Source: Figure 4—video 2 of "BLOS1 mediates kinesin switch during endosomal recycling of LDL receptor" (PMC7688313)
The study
The authors examine how the LDL receptor travels through endosomes back to the surface of liver cells, and test the roles of the protein BLOS1 and of kinesin motors, using knockout mice, primary hepatocytes and human Hep G2 cells.

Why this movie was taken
KIF13A is a kinesin-3 motor. Its rigor mutant, KIF13A-R, lacks ATPase activity, so it binds microtubules but cannot move along them. Live Hep G2 cells express KIF13A-R-GFP (green) and were incubated with Dextran-TMR (molecular weight 10,000; red) to label lysosomes. Other movies in the set film recycling endosomes; this one films lysosomes. Layout: large view on the left, two enlarged regions on the right, later marked A (top) and B (bottom) by dashed boxes on the left view. Imaged every 1 s; printed clock (apparently min:s) 00:00 to 03:58. The clock is on the large view at first and on the enlargements at the end, so the sequence probably plays twice (not stated). Scale bar 10 µm (large view).

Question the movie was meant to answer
How do the dextran-labelled lysosomes behave, in position and movement, in a cell expressing KIF13A-R?

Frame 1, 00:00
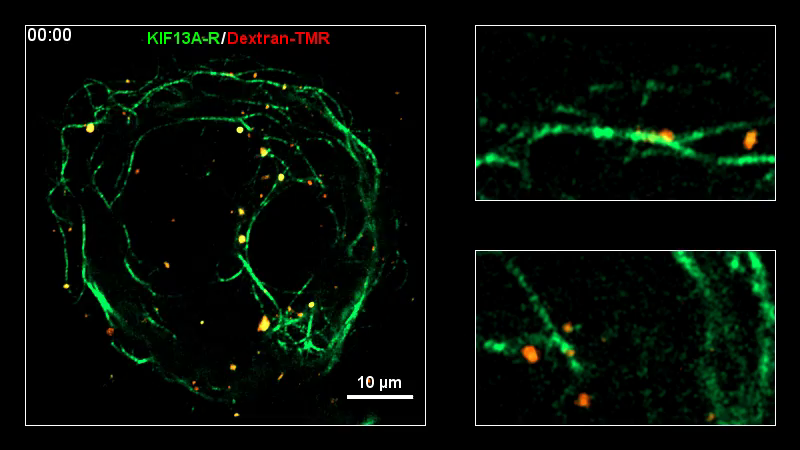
This Hep G2 cell expresses a KIF13A that grips microtubules but cannot step, so the motor has become a static coat along its tracks. It outlines long, curving filaments and thicker bundles that sweep around the cell periphery and skirt two dark, rounded areas, probably nuclei. These are most simply KIF13A-R-bound microtubules. In this study's recycling-endosome movie, however, KIF13A-R filaments also carry RAB11A, and KIF13A normally draws out tubular recycling endosomes (PMC9081326), so some may include endosomal membrane stuck along a microtubule. Tubulin is not labelled, so the dark space between them may hold bare microtubules.

Dextran enters by fluid-phase endocytosis and collects in lysosomes. In other cells, dynein carries lysosomes inward, while kinesin-1 and some kinesin-3 motors, recruited through BORC (which contains BLOS1) and Arl8, carry them outward. KIF13A is better known for moving recycling endosomes. The experiment therefore asks whether lysosomes still move, or whether the rigor motor tethers them or obstructs their tracks.

At the start, lysosomes are scattered from the space between the dark areas out to the cell edge, not gathered into one cluster. In the upper enlargement, one sits on a decorated microtubule near a junction, while another lies between filaments; the lower enlargement likewise has lysosomes both beside and away from filaments. Mixed signal on the brightest lysosomes could be bound KIF13A-R, overlap with a filament or spectral bleed-through. Contact alone does not show attachment, and motility cannot be judged from one frame.

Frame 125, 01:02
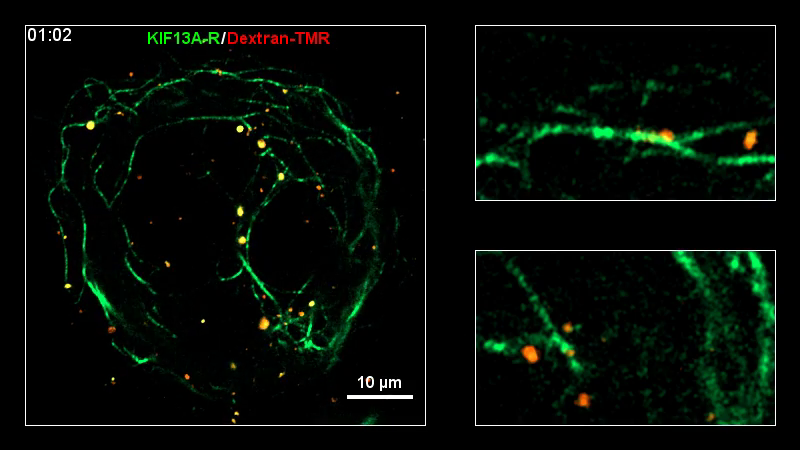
Over this first minute, most large lysosomes hold their positions, and the KIF13A-R-coated microtubules keep nearly the same layout. The big lysosomes lined up between the two dark areas and the one near the left cell edge barely shift, so they are confined, whether by attachment, crowding or simply a pause. One above the right-hand dark area creeps about 1 µm, mostly in small steps rather than a sustained run.

Small dextran-positive organelles are more mobile, and at least one is clearly transported: within the left-hand dark area, it travels about 2.3 µm in six seconds (00:44–00:50), near 0.4 µm/s in a nearly straight line, then stops. It must pass over or under the probable nucleus, and no coated filament lies on its path, so it probably uses an uncoated microtubule. Movement is therefore not abolished across the cell.

The large lysosome beside the tangle loses its pointed extension by about 20 s and then stays rounder. A tubule may have retracted or a touching neighbour may have moved off or out of focus.

The right peripheral bundle looks fainter, perhaps from bleaching or focus drift, so this need not mean motor release. Both enlargements are frozen here and say nothing about motility. This movie has no control cell, so the confinement cannot be assigned to KIF13A-R.

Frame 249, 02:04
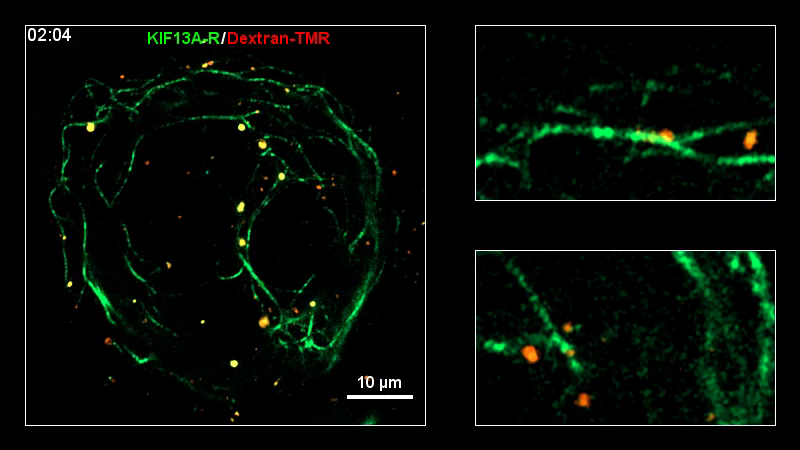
The large lysosomes remain confined for a second minute, so a brief pause now looks less likely than attachment or crowding. Those between the two dark areas, beside the tangle and near the left edge shift by less than about 1 µm, while the KIF13A-R-coated microtubules around them keep their layout.

The arrest is not complete, and a coated track is no barrier. Near the top of the space between the dark areas, a small dextran-positive organelle runs along a coated filament and through its fork, about 2.5 µm between 01:13 and 01:18 at roughly 0.5 µm/s, then turns back. An ATP-using motor must be stepping there beside the static KIF13A-R, or along a bare microtubule in the same bundle.

A lysosome near the lower-left edge stays put until about 01:33, then glides steadily about 1.8 µm toward the lower cell margin by 02:02, crossing the gap between the ends of two coated filaments. At 0.06 µm/s this is far slower than free motor transport, perhaps a load working against a tether. Two small organelles beside the tangle creep at most about 1 µm over the minute. Near the bottom of the cell, another lysosome brightens by about 01:22 and stays bright, probably by rising into focus, though fusion delivering more dextran is possible.

The tracks have lasted two minutes, so microtubule loss does not explain the confinement.

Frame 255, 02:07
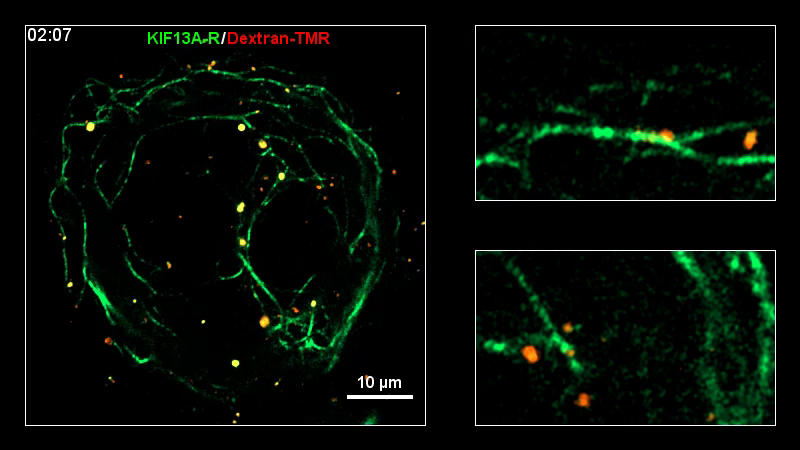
The large lysosomes remain confined at one-second resolution: those between the two dark areas and beside the tangle keep their positions against unchanged KIF13A-R-coated microtubules. The lysosome near the bottom of the cell shifts only about 0.2–0.3 µm, too little to count as a run.

One small dextran-positive organelle behaves differently. Just outside the right peripheral bundle, it travels about 1.2 µm in three seconds, moving the same way each second, toward the lower part of the cell and roughly parallel to its margin. That is about 0.4 µm/s, much closer to motor speed than the creeping organelles noted earlier. It probably follows a microtubule carrying little or no KIF13A-R, since no bright filament lies along its path, but three steps cannot rule out diffusion, and it could belong to a neighbouring cell. If it is in this cell, transport persists for some small organelles while the large ones stay put.

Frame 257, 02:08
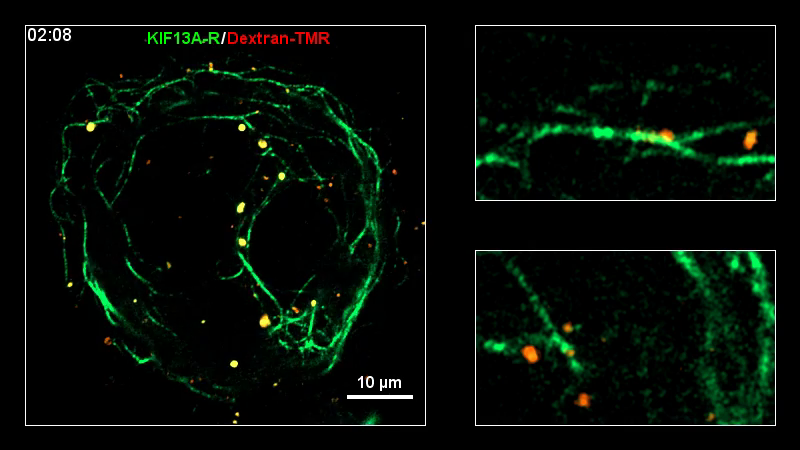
The large lysosomes stay confined through this second. Those lined up between the two dark areas and the one beside the tangle hold position to within about 0.1 µm, while the KIF13A-R-coated microtubules around them keep their layout. The lysosome near the bottom of the cell moves by perhaps 0.2 µm, which still fits jiggling in place better than a run.

The fast organelle outside the right bundle has a likely match about 0.7 µm farther along, now curving inward toward the bundle. A fourth fast step makes transport more likely than diffusion, and the inward turn suggests a curved track rather than free drift. Most other small dextran-positive organelles, including those around the right-hand dark area, shift by less than about 0.4 µm, and a few dim or brighten. Organelles this small slip easily in and out of the focal plane, so this is not evidence of fusion or loss.

KIF13A-R looks brighter on the right bundle than a second ago. Such quick recovery favours focus over irreversible bleaching or motor release as the cause of at least some of its earlier fading.

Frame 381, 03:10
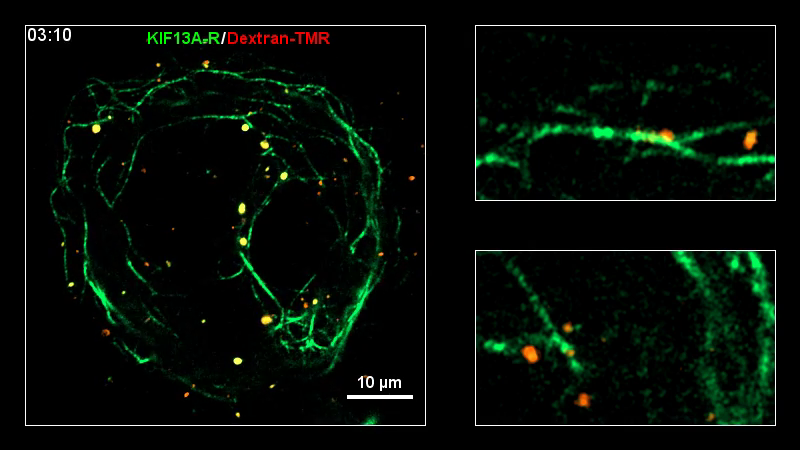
The large lysosomes still go nowhere lasting, but three show that confinement is not rigid. The one near the bottom of the cell drifts about 0.7 µm toward the margin by 02:39, shifts roughly 1.3 µm back inward by 02:50, then settles. A brief motor pull or slack in a tether would fit, and immobile adhesion would not. The lower-left lysosome that had crept toward the margin goes back inward, about 1.2 µm between 02:25 and 03:10, so it too may be on a leash. The left-edge lysosome moves about 0.9 µm, then stops, while those between the dark areas hold beside the persistent KIF13A-R-coated microtubules.

Smaller organelles differ. Just inside the right bundle, one runs about 2.8 µm toward it in six seconds (02:18–02:24), near 0.5 µm/s, which looks motor-driven. Outside that bundle, another rests until about 02:46, then advances about 2.8 µm outward by 03:10 in bursts and pauses, perhaps interrupted transport on uncoated tracks, though it may lie in a neighbouring cell. A third stays on the coated bundle from 02:18 to 03:00, consistent with tethering or a blocked track. Beside the tangle, a pair keeps creeping, about 1.4 µm over the minute. Small organelles are still transported, but this movie has no control cell, so the rigor motor's effect remains unproven.

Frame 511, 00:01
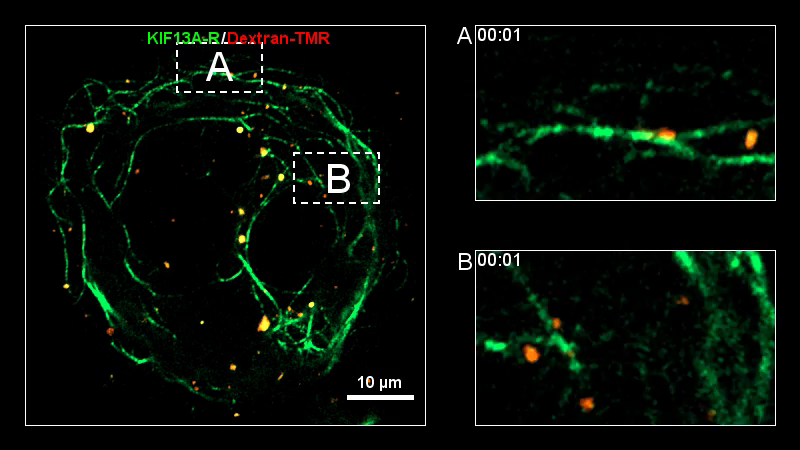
Small dextran-positive organelles are transported at motor speed in the last 48 seconds of the first run (03:10 to 03:58), while the large lysosomes stay confined beside persistent KIF13A-R-coated microtubules. One rests against the right bundle until 03:21, edges outward by 03:39, then runs about 4 µm outward in five seconds (03:40–03:45), near 0.9 µm/s. That is ordinary kinesin speed, so a carrier that sat on coated tracks can be released and carried off by another motor, probably on an uncoated track. Another, near the bottom of the cell, runs about 3 µm toward the margin at roughly 0.6 µm/s (03:51–03:56).

The large view has now gone back to its opening frame and stays frozen there, so its rearranged lysosomes are a reset, not a sudden response. Comparing start with end of the run, the large lysosomes finish within roughly 1 µm of where they began, which supports long-lived confinement.

The enlargements now run. In A, the lysosome on the decorated microtubule and its neighbour barely move in this first second. In B, the large one by the filament also holds, while a small neighbour appears displaced by about 0.5 µm and others appear or vanish, perhaps through focus. Small organelles remain the more mobile group.

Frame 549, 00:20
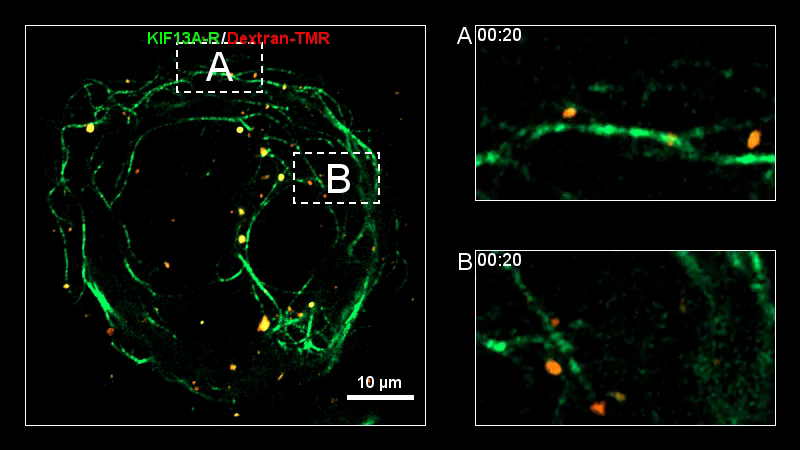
Lysosomes next to KIF13A-R-coated microtubules still make short excursions, so the static motor neither pins every lysosome nor fully blocks its track. In B, a small one moves about 1.1 µm along a coated filament between 00:01 and 00:04, then creeps back to its start by 00:20. This quick move and slow return could reflect opposing motors, or an elastic tether recoiling. The larger lysosome shifts about 1.3 µm toward that filament, mostly between 00:02 and 00:06, and then holds, as if captured or obstructed there.

In A, two things happen on one coated filament in opposite directions. A faint dextran-positive organelle emerges from the bright group, can be followed from 00:04 to 00:08 over about 1.5 µm along the filament away from the fork, near 0.4 µm/s, then stays near its new place. The brighter lysosome left behind slides about 1 µm the other way, toward the fork, dimming as it goes, then wavers back by a similar distance. Transport in both directions on the same coated filament would fit motors of opposite polarity, or microtubules of mixed polarity in a bundle. The neighbour lying between the filaments in A hardly moves.

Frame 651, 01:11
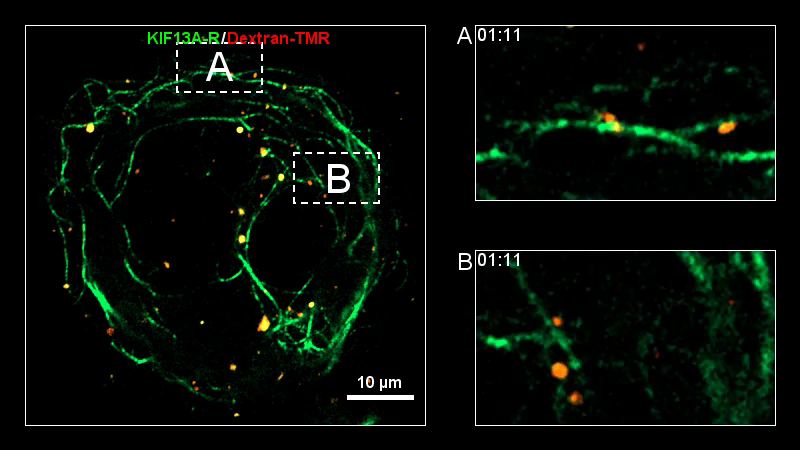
Lysosomes in A move along the KIF13A-R-coated microtubule itself, so its static motor coat slows or interrupts transport at most, without sealing the track. The weak dextran spot there slides about 2 µm along the filament, away from the fork, between 00:20 and 00:37, near 0.1 µm/s, then lingers. Other dextran-positive organelles join it by 00:37. The group fades, brightens again by 01:02 and sits slightly farther along at 01:11. Crawl and pause would suit motors working against obstacles or a dragging tether; crowding or contacts between lysosomes could also hold them.

The small organelle that had run ahead along this filament goes about 1.4 µm farther by 00:25, then dims and lingers. The lysosome between the filaments stays within about 0.5 µm until 01:01, shrinking as if leaving focus. At 01:03 a bright one lies on the adjoining coated branch about 1 µm away and stays there to 01:11, so the same lysosome has probably hopped onto that track after a minute of stillness, though another rising into focus is possible.

In B, the large lysosome stays confined within about 0.5 µm. A smaller one closes roughly 1 µm toward it by 00:37, then stops beside it without visibly fusing.

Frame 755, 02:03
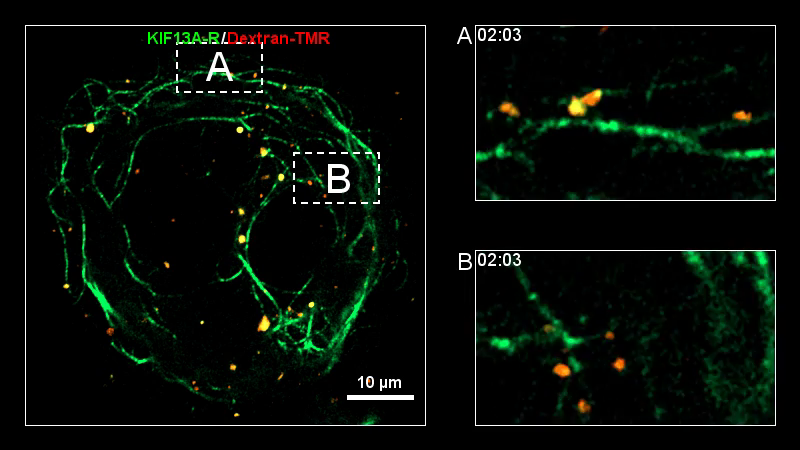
Lysosomes in A advance and then reverse, which points to opposing motors or elastic tethers more than to a fixed block. The group crawling along the KIF13A-R-coated microtubule goes on in the same direction, away from the fork, about 1.4 µm between 01:11 and 01:20, then shuttles over about 1.3 µm. By 02:03 it has shifted clear of the filament and resolves into two touching organelles, perhaps still tethered or held by an uncoated track.

The bright lysosome on the adjoining branch makes motor-like runs. It slips outward about 1.6 µm by 01:20, then runs roughly 2.6 µm back toward the fork in three seconds, near 0.9 µm/s. It drifts outward again, out of view by 01:39, and what is probably the same lysosome comes back at 01:42, running about 2 µm inward in three seconds off the branch. Slow outward and fast inward movement would suit dynein winning against weaker kinesins, or a stretched tether releasing, if the fork lies on the inward side.

In B, the large lysosome still stays within about 0.3 µm. Its smaller neighbour withdraws roughly 1 µm by 01:28 and comes back by 01:48 without visible fusion. Another small organelle leaves the coated filament after 01:28 and creeps about 2 µm into the space beyond, evidence that filament contact is reversible. Farther out, one creeps about 3 µm toward the bundle by 01:51, then runs some 2.5 µm back in three seconds.

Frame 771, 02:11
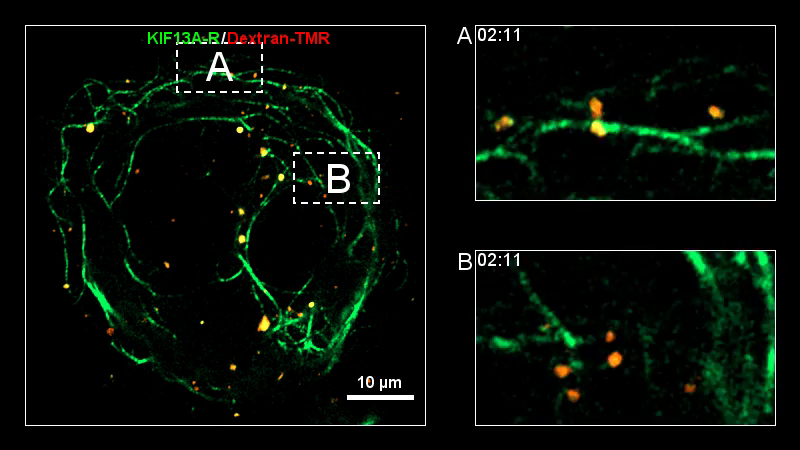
The lysosome pair in A swings back onto the KIF13A-R-coated microtubule, which makes lasting detachment at 02:03 less likely. Between 02:04 and 02:11 the nearer lysosome returns steadily by about 1.4 µm, near 0.2 µm/s, while its partner moves less, so the pair pivots from lying alongside the filament to standing across it. A recoiling tether or motors reeling in the nearer organelle would fit. The two stay in contact without visibly fusing.

The lysosome beside the adjoining branch barely moves until 02:10, then shifts about 1.4 µm inward, toward the fork, within one second. That abrupt step reaches kinesin or dynein speeds, though sudden release of tension could also cause it. It ends off the coated branch, perhaps on an uncoated track.

In B, the large lysosome still holds, while its smaller neighbour swings about 1 µm back toward it between 02:08 and 02:11, another sign of a loose hold. A small organelle appears beside the peripheral bundle at 02:08 as the bundle sharpens, so it probably came into focus.

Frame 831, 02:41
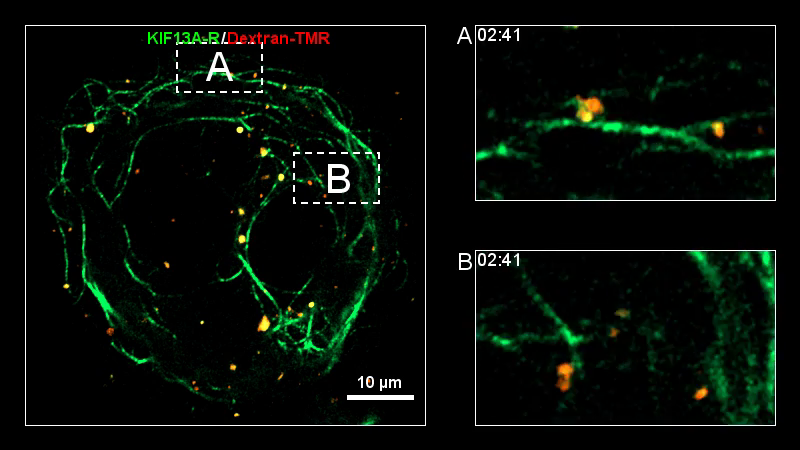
Lysosomes in A and B alternate holds with runs, so the KIF13A-R coat lets contacts form and break instead of locking organelles down. The clearest run is in B: one lysosome, with no bright coated filament on its path, moves about 2.8 µm toward the peripheral bundle between 02:18 and 02:24, near 0.5 µm/s, then dims and halts about 3 µm from its start, probably leaving the focal plane. Outward motor transport on an uncoated track would fit. A bright one beside the bundle at 02:41 is more likely the organelle already lingering there at 02:11, returning to focus.

In A, the lysosome beside the adjoining branch creeps past the fork, about 1.9 µm toward its paired neighbours by 02:29, then returns 2 µm in two seconds, near 1 µm/s, and lands on the coated branch by 02:36, where it holds. The slow approach and faster return would suit opposing motors or a recoiling tether. In the pair, the nearer lysosome straddles or passes just beyond the coated microtubule until 02:26, then pulls back across it by 02:31. The two end bunched against one side, apparently without fusing; one contact probably acts as a pivot.

The two lysosomes by the coated filament's end in B draw together by 02:16 and stay within about 0.7 µm. They still look two-lobed, so docking or crowding fits better than completed fusion.

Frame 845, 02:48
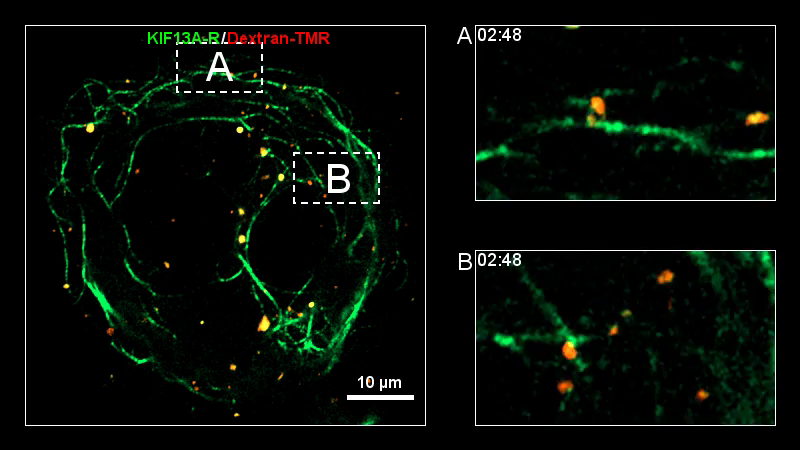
Lysosomes in contact with KIF13A-R-coated microtubules still break free and run briefly, so these contacts act as reversible holds. In A, the lysosome on the coated branch stays near its landing spot until 02:42, then moves about 1.7 µm away from the fork by 02:46 and stops. At roughly 0.4 µm/s this looks motor-driven, starting on or beside the faintly decorated branch. It stops where a small dextran-positive organelle had been sitting, and the two become one lobed body, so docking fits, while fusion is unproven. The pair on the main filament stays in place, standing across it. The member touching the filament dims, probably by leaving focus, since its partner does not grow.

In B, the two-lobed pair separates: one lysosome moves about 0.9 µm up the coated stub to the filament junction, mostly between 02:44 and 02:46, while the other stays behind. That confirms docking, not completed fusion, and weakens the idea that this larger lysosome was permanently anchored. The organelle appearing nearer the peripheral bundle probably entered focus as the bundle blurred.

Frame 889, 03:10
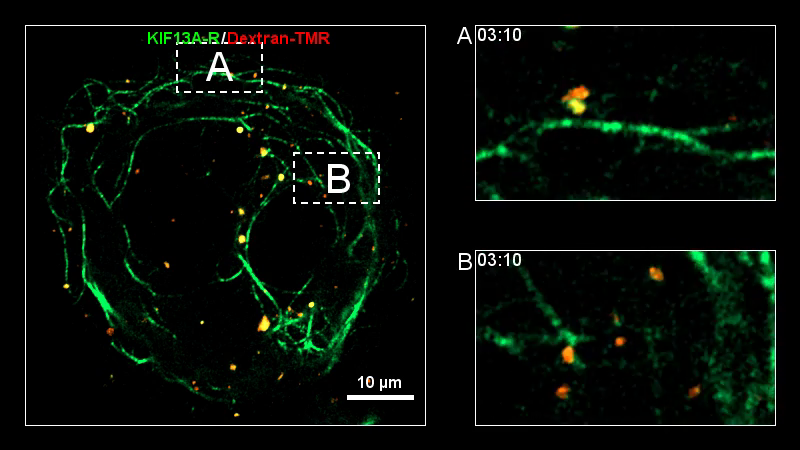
The lysosome pair in A comes off its KIF13A-R-coated microtubule again while staying joined, so this contact is again a reversible hold. The dimmed member is bright by 02:52 and still against the filament, which supports my reading that it had left focus. It then acts as a foot while its partner swings around it. By 03:02 the two are linked by only a thin dextran-positive bridge, possibly a tubule or a small organelle between them. Between 03:06 and 03:10 the foot lifts clear and the partner swings about 1.2 µm, near 0.3 µm/s, drawing the pair compact again. A motor pulling from a neighbouring, perhaps uncoated, track or elastic recoil would fit; fusion is not shown.

The docked body by the branch shrinks and fades while drifting about 1 µm toward the main filament by 02:59, so it probably slips out of focus.

In B, lysosomes shift by less than about 0.6 µm, and the one that moved to the coated junction stays there, consistent with recapture or a pause.

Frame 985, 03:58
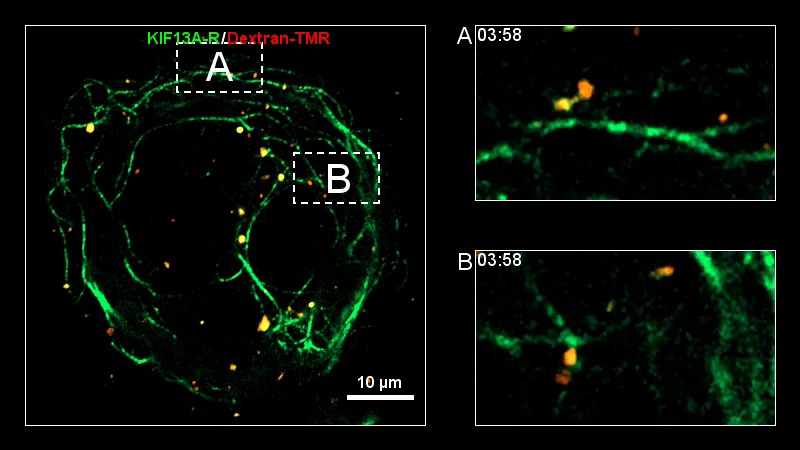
The paired lysosomes in A touch the KIF13A-R-coated microtubule again and then lift away, so this contact stays reversible to the end. By 03:26 the foot reaches back to the filament while its partner stays on the far side. The foot then withdraws and the pair is compact by 03:50, but by 03:58 they are about 1.2 µm apart, joined by a thin dextran-positive bridge. Motors pulling two still-tethered organelles apart would fit. A smaller lysosome, visible on the coated branch by 03:26, stays within about 0.4 µm, so it may be held there.

In B, the lysosome at the coated junction wobbles by about 0.5 µm but stays, and its former partner closes in from about 1.6 to 0.9 µm and touches it again by 03:50: docking is repeatable, without shown fusion. Others vanish, probably out of focus.

Overall, lysosomes remain dispersed, with large ones mostly confined and smaller ones alternating pauses, reversals and short runs. In an untransfected Hep G2 cell filmed elsewhere in this study, large dextran-labelled lysosomes are about as still, so their confinement need not come from KIF13A-R. One cell of each kind cannot exclude a smaller effect.

